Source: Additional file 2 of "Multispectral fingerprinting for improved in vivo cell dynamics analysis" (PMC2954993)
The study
The authors use the cranial neural crest of living chick embryos to compare fluorescent labelling and confocal imaging strategies for identifying and tracking single cells.

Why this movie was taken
It is the single-colour example in the cell-tracking part. Plasmids were injected into the neural tube of embryos at about the 8-9 somite stage and electroporated; time-lapse embryos were re-incubated for about 6 h and imaged as whole-embryo explants by confocal microscopy. Red is H2B-RFP, a nuclear label, so each red spot should be a labelled nucleus; unlabelled cells are not seen. Additional file 3 is described as the same recording with all channels (H2B-GFP and H2B-RFP) shown. Single panel, small cropped field, 23 frames. The neural tube lies towards the right-hand side and the peripheral target towards the left; neither is labelled in the frames. 5 min between frames, about 2 h in total; no printed clock or scale bar. Each nucleus is about 10 µm.

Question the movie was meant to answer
How do individual labelled cells move over time, and how well can each one be followed with a single nuclear colour?

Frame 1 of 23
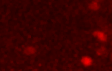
Cranial neural crest cells leave the dorsal neural tube by an epithelial-to-mesenchymal transition and crawl through loose mesenchyme toward the face and branchial arches, where other work shows they form skeleton, connective tissue, cranial ganglia and pigment cells. They travel as a loose stream, guided by neighbour contacts, matrix and local signals. Electroporation gave a scattered subset of cells the H2B-RFP plasmid; the fusion histone packs into chromatin, so it marks the nucleus but hides the protrusions that pull the cell along. The movie asks how these nuclei travel, and whether one colour is enough to keep their identities apart.

At the start, about five labelled nuclei are visible. Four lie on the neural tube side, and one dim nucleus sits alone, roughly 50 µm further toward the periphery, probably a cell that left earlier. The dark space between them is presumably filled with unlabelled crest and mesenchyme. Nuclei differ strongly in brightness, probably through unequal plasmid uptake, though depth in the explant would also dim them. One bright nucleus is round and compact; the one above it is long and bent, either a single nucleus squeezed between neighbours or two touching nuclei that this label cannot separate. Direction and speed cannot be judged yet.

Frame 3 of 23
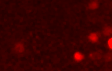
The labelled crest cells are advancing away from the neural tube, each at its own pace. Taking a nucleus as 10 µm, the lone leading cell and the compact bright one moved about 11 and 9 µm toward the periphery in 10 min, roughly 55-65 µm/h, similar to the 62 µm/h used for leading chick cranial crest cells in models built on earlier measurements (PMC12862124). The cell at the top barely moved, which argues against simple drift of the explant and suggests that each cell crawls on its own account, perhaps pausing while it probes its surroundings.

The bent nucleus shortened and rounded as it advanced about 7 µm. No equally bright partner split from it, so a single nucleus deformed in a tight space and then relaxing is now more likely than two touching ones.

Behind them, a very bright nucleus entered from the neural tube side, with dimmer ones nearby, as expected if followers keep supplying the stream. Brightness helps tell these cells apart, but the dim nuclei are already hard to follow.

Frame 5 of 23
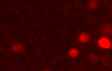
The crest cells move in bursts rather than at a steady pace, as described for chick cranial crest elsewhere (PMC4893160). The lone leader, which had kept up with the others, advanced only about 3 µm, all of it in the first 5 min, and then stood still while its nucleus lengthened along the path. The formerly bent nucleus went from laggard to fast mover, covering about 10 µm. It passed through a wedge shape with a bright leading side and then rounded, as expected if it squeezes through gaps as the cell body is drawn forward.

The very bright follower crept, then surged roughly 7 µm in 5 min. Such spurts probably reflect a rear letting go after the front has gripped, but the cytoplasm is unseen. The top cell stayed almost still.

The compact cell moved about 6 µm, veering toward its neighbour and narrowing their gap from about 24 to 18 µm; attraction or a shared path could explain this. It also dimmed, probably through a change in depth, since H2B is stable, so brightness is an imperfect identity tag. Another faint nucleus is appearing at the field's lower edge.

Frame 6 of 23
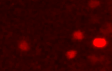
The lone leader has turned back: its nucleus rounded and moved about 7 µm toward the neural tube in 5 min. Crest cells behind it advanced over the same interval, so uniform explant drift cannot explain the reversal. In other work, chick cranial crest cells in regions of the inhibitory protein Colec12 also reverse and head back toward the neural tube (PMC12862124). Here the leader may have lost its grip, met an unlabelled cell or reached an unfavourable patch; none of these is visible. A less likely reading is that this nucleus sank out of focus while another rose nearby, which a single colour cannot exclude.

The formerly bent nucleus moved another 5 µm outward. The very bright follower advanced about 5 µm and lengthened along its path, consistent with the nucleus being drawn forward, although its saturated signal blurs the true outline. The compact cell slowed to about 3 µm and its gap from the formerly bent one widened slightly, weakening the idea of mutual attraction. The faint nucleus at the lower edge is no longer visible, probably having left the field or focal plane.

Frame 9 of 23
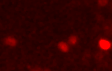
The crest cells have split in direction: the leader pressed outward again while two cells nearer the neural tube fell back. After one more small inward step, the leader covered about 6 and then 10 µm in successive 5 min steps, so its earlier reversal was brief. This fits repolarisation after losing grip or meeting a neighbour, though the trigger is unseen.

The very bright follower stalled, its nucleus stretched into an arc, then rounded up near its rear end, net about 5 µm back. Probably its front entered a tight gap and let go before the rear did; no second nucleus separated, so this was not division. The top cell also retreated, about 9 µm.

The compact and formerly bent cells converged from about 20 to 12 µm, mostly in the last step and with both moving, so I would revive attraction or a shared path. Their hidden cell bodies probably touch now. Position and brightness still separate them, but a swap would be hard to detect if they came closer.

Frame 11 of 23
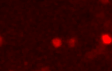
The crest cells now behave as individuals rather than a linked file. The pair that had converged separated again, from about 11 to 15 µm between nuclei: its outer cell rounded and advanced about 8 µm, mostly in the first 5 min, while the inner one hardly progressed, stretched briefly toward the neural tube and dimmed. I would therefore drop lasting attraction. Brief contact then repulsion (contact inhibition of locomotion, well shown in frog and fish crest) could fit, but work on chick cranial crest argues that these cells steer by refining their protrusions and largely forgo it (reviewed in PMC11743681), and chance passing fits too.

The leader moved about 10 µm outward in 5 min and is now leaving the field; its turn back had cost it about 17 min, the time it needed to regain its earlier outward position.

The very bright follower did not resume its outward course. It shifted about 5 µm, mainly sideways; several nuclei share that shift, so tissue movement may contribute, but the inner cell moved the opposite way. The faint band beside it is probably dim, out-of-focus nuclei, since H2B should not mark a protrusion, and these cannot be tracked.

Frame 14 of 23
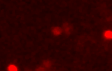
The crest cells have largely stopped gaining distance toward the periphery and now move across the stream. The outer cell of the pair shifted about 11 µm sideways with almost no outward progress, while the very bright follower hardly moved sideways for 10 min and then shifted about 4 µm. Local tissue movement may add to that last step, but the pair's earlier shift is mostly their own crawling, perhaps a search for a path around unlabelled cells.

The inner cell first lagged, widening the gap to about 18 µm, then caught up to about 11 µm. This weakens my contact-repulsion reading: repeated parting and rejoining fits loosely associated cells sharing a path, or chance.

Both nuclei dimmed, probably by changing depth, and the inner one's ragged outline could hide a second nucleus. The leader has left the field. A very bright nucleus entered from the side within 5 min, about 35 µm from the leader's last position, so it is almost certainly another cell.

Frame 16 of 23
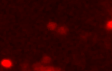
The paired crest cells have resumed outward travel after coming so close that their nuclei merged into one dim, slanted patch. Five minutes later two rounded nuclei lie about 10 µm apart, each some 5 µm further toward the periphery. With H2B-RFP alone a swap would be hard to exclude, because their brightness is now similar. The two-colour version of this recording settles it: the compact cell also carries strong H2B-GFP and the formerly bent one much less, and the strongly double-labelled nucleus lies outermost before, during and after the overlap, so they kept their order. The merging is probably close packing or overlap in depth. The inner nucleus's cleaner outline weakens my suggestion of a hidden second nucleus.

The bright newcomer advanced about 6 µm outward. The very bright follower instead slid about 10 µm sideways without outward progress and is now cut by the edge of the field. Several nuclei share a smaller sideways shift, probably tissue movement, but the follower exceeded it and the inner cell opposed it, so both probably crawled as well. The same shift may have helped bring in the crowded, unresolved nuclei at the lower edge.

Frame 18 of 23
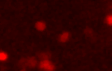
The paired crest cells have broken apart: the gap between their nuclei grew from about 10 to 20 and then 26 µm in 10 min. The outer cell travelled steadily outward, about 6 µm per 5 min. The inner cell sidestepped about 8 µm in the first 5 min, its nucleus lengthening across the stream, then stalled. Several other nuclei shifted about 4-7 µm sideways in the opposite sense over the 10 min, so shared tissue movement cannot explain the inner cell's turn.

Parting soon after such close packing could be contact repulsion, though the outer cell was already heading outward, an unlabelled obstacle could have deflected the inner one, and chick cranial crest cells elsewhere move almost at random relative to one another within the advancing group (PMC4893160). Their wide separation now makes a new swap unlikely.

The bright newcomer continued outward and sideways and is now cut by the edge of the field. The bright cell at the neural tube edge, probably the very bright follower, is still there; its sideways slide of about 5 µm now largely matches the shared shift, so active crawling is less certain.

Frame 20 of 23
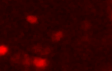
The stream is moving outward again, with neighbouring crest cells advancing at similar but unequal rates. The outer cell of the former pair covered about 11 µm in 10 min, heading diagonally as its nucleus lengthened. The inner cell ended its stall and advanced about 6-7 µm outward, yet their gap still widened to about 31 µm. Both now head the same way at different speeds, so active repulsion is not needed to explain this further separation.

Much of the sideways component is shared with the dim and peripheral nuclei, probably tissue movement, whereas the inner cell largely resisted it. A bright nucleus at the lower edge also advanced about 6-7 µm outward, with a cleaner oval outline, though the dim cells beside it remain unresolved.

The bright newcomer edged about 2 µm outward, then back, making no lasting outward progress. The bright cell at the neural tube edge has slid almost wholly out of the field while continuing sideways; only a faint rim of its nucleus is left.

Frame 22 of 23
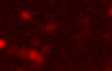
The crest cells continue diagonally outward, and the former pair now travels nearly in parallel. The outer cell advanced steadily, about 3 µm outward per 5 min, while the inner one covered a similar outward distance but moved further sideways, closing the gap slightly from about 31 to 28 µm. The bright newcomer and a dim nucleus near the neural tube shared roughly 4-6 µm of that sideways motion, so tissue movement probably carries much of it. The inner cell exceeded it, having resisted it before, which suggests its own steering. It also dimmed, probably by changing depth.

The bright lower nucleus became long and oblique, its brightest end outward. One nucleus squeezing through a gap fits, but an overlapping second nucleus is possible; no separation or condensed chromosomes show division.

The nucleus at the neural tube edge has edged slightly back into view, about 4 µm further along the same sideways course, so it is most likely the same very bright follower. With so little of it visible, one colour cannot prove this.

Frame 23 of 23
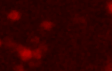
The crest cells finish with an outward surge, unequal from cell to cell. The outer cell of the former pair jumped about 12 µm in 5 min with almost no sideways motion, roughly four times its recent rate, while the inner cell gained only about 4 µm and brightened, probably returning toward the focal plane. Their gap widened to about 35 µm, so their parallel travel was brief. A faint nucleus nearby gained no outward distance, so bulk drift cannot explain the burst. The newcomer has nearly left the field.

The long lower nucleus has given way to a bright round one, about 7 µm further outward, and a dimmer one about 11 µm behind it. I now favour two overlapping cells parting over one squeezed nucleus; without visible condensed chromosomes, and with unequal brightness, division is unlikely but not excluded.

Across the movie, cells progress by bursts, pauses and detours. One nuclear colour follows isolated cells well but loses certainty in crowds, overlaps and absences.

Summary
Cranial crest cells crawl from the neural tube through mesenchyme toward the periphery, each steered by its own protrusions, its neighbours and the matrix. H2B-RFP shows only the nuclei of the electroporated subset. From 0-20 min most labelled cells advanced outward in bursts, with nuclei lengthening or bending and then rounding. The leader turned back at 25 min but recovered by 40 min, when the very bright follower and the top cell had retreated. By 65 min outward progress had slowed and sideways movement dominated. Two cells repeatedly converged and parted: their nuclei merged at about 70 min, then stood 26 µm apart by 85 min. Outward travel resumed, ending at 110 min with an 11 µm jump by the outer cell.

The outer and inner cells of the pair gained about 73 and 54 µm outward, roughly 40 and 29 µm/h, along paths travelled at about 50 µm/h, taking a nucleus as 10 µm (the scale could be off by about a quarter). Progress was therefore directed overall but irregular. Shared tissue movement probably contributed to the sideways part. No division was established.

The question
Partly answered. Individual cells move outward by bursts, pauses, detours and brief reversals, and neighbours differ in timing (frames 1-11, 18-23). Isolated nuclei are easily followed at 5 min intervals, such as the leader until it left and the pair in frames 18-23.

One colour becomes uncertain when nuclei overlap (frame 15, between the notes for frames 14 and 16), crowd together (lower cells, frames 14-23), or are almost lost at the edge of the field (neural tube edge, frames 20-22). Brightness helps little because it changes, probably with depth. A swap in the pair would have changed their outward gains to about 87 and 40 µm, so identity matters. The two-colour version of the same recording excludes that swap: the outer nucleus has about twice the H2B-GFP to H2B-RFP ratio of the inner one, both before and after the overlap. It does not help with the lower crowd, whose nuclei show no detectable H2B-GFP.

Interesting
1. *Repeated meeting and parting.* The pair converged by 40 min, separated, rejoined by 65 min and parted after 75 min. This could be contact repulsion balanced by attraction, a shared path, or chance. Chick cranial crest cells are reported to steer by refining protrusions and not by contact inhibition (reviewed in PMC11743681), and to move almost at random relative to one another within the group (PMC4893160), which favours chance or a shared path. Low confidence, from one pair. Test: membrane label with sparse multicolour nuclei, scoring direction after contact against randomised tracks; then disturb N-cadherin.

2. *Shared sideways movement.* From 65-110 min the newcomer and the nucleus at the neural tube edge, probably one continuous track, each shifted about 25 µm in the same sideways direction, but the pair only about 15 and 4 µm. Tissue or explant movement could carry the cells, with the pair steering against it or lying in slower tissue. Moderate confidence that a shared component exists, low for its cause. Test: label mesenchyme, neural tube and matrix as references and subtract their motion.

3. *Nuclear deformation during travel.* Bent and long nuclei rounded as cells advanced, but also when the follower fell back. Tight gaps may limit speed. Low to moderate confidence, given blur and overlap. Test: faster 3D imaging with membrane and matrix labels, then alter lamin A or myosin activity.

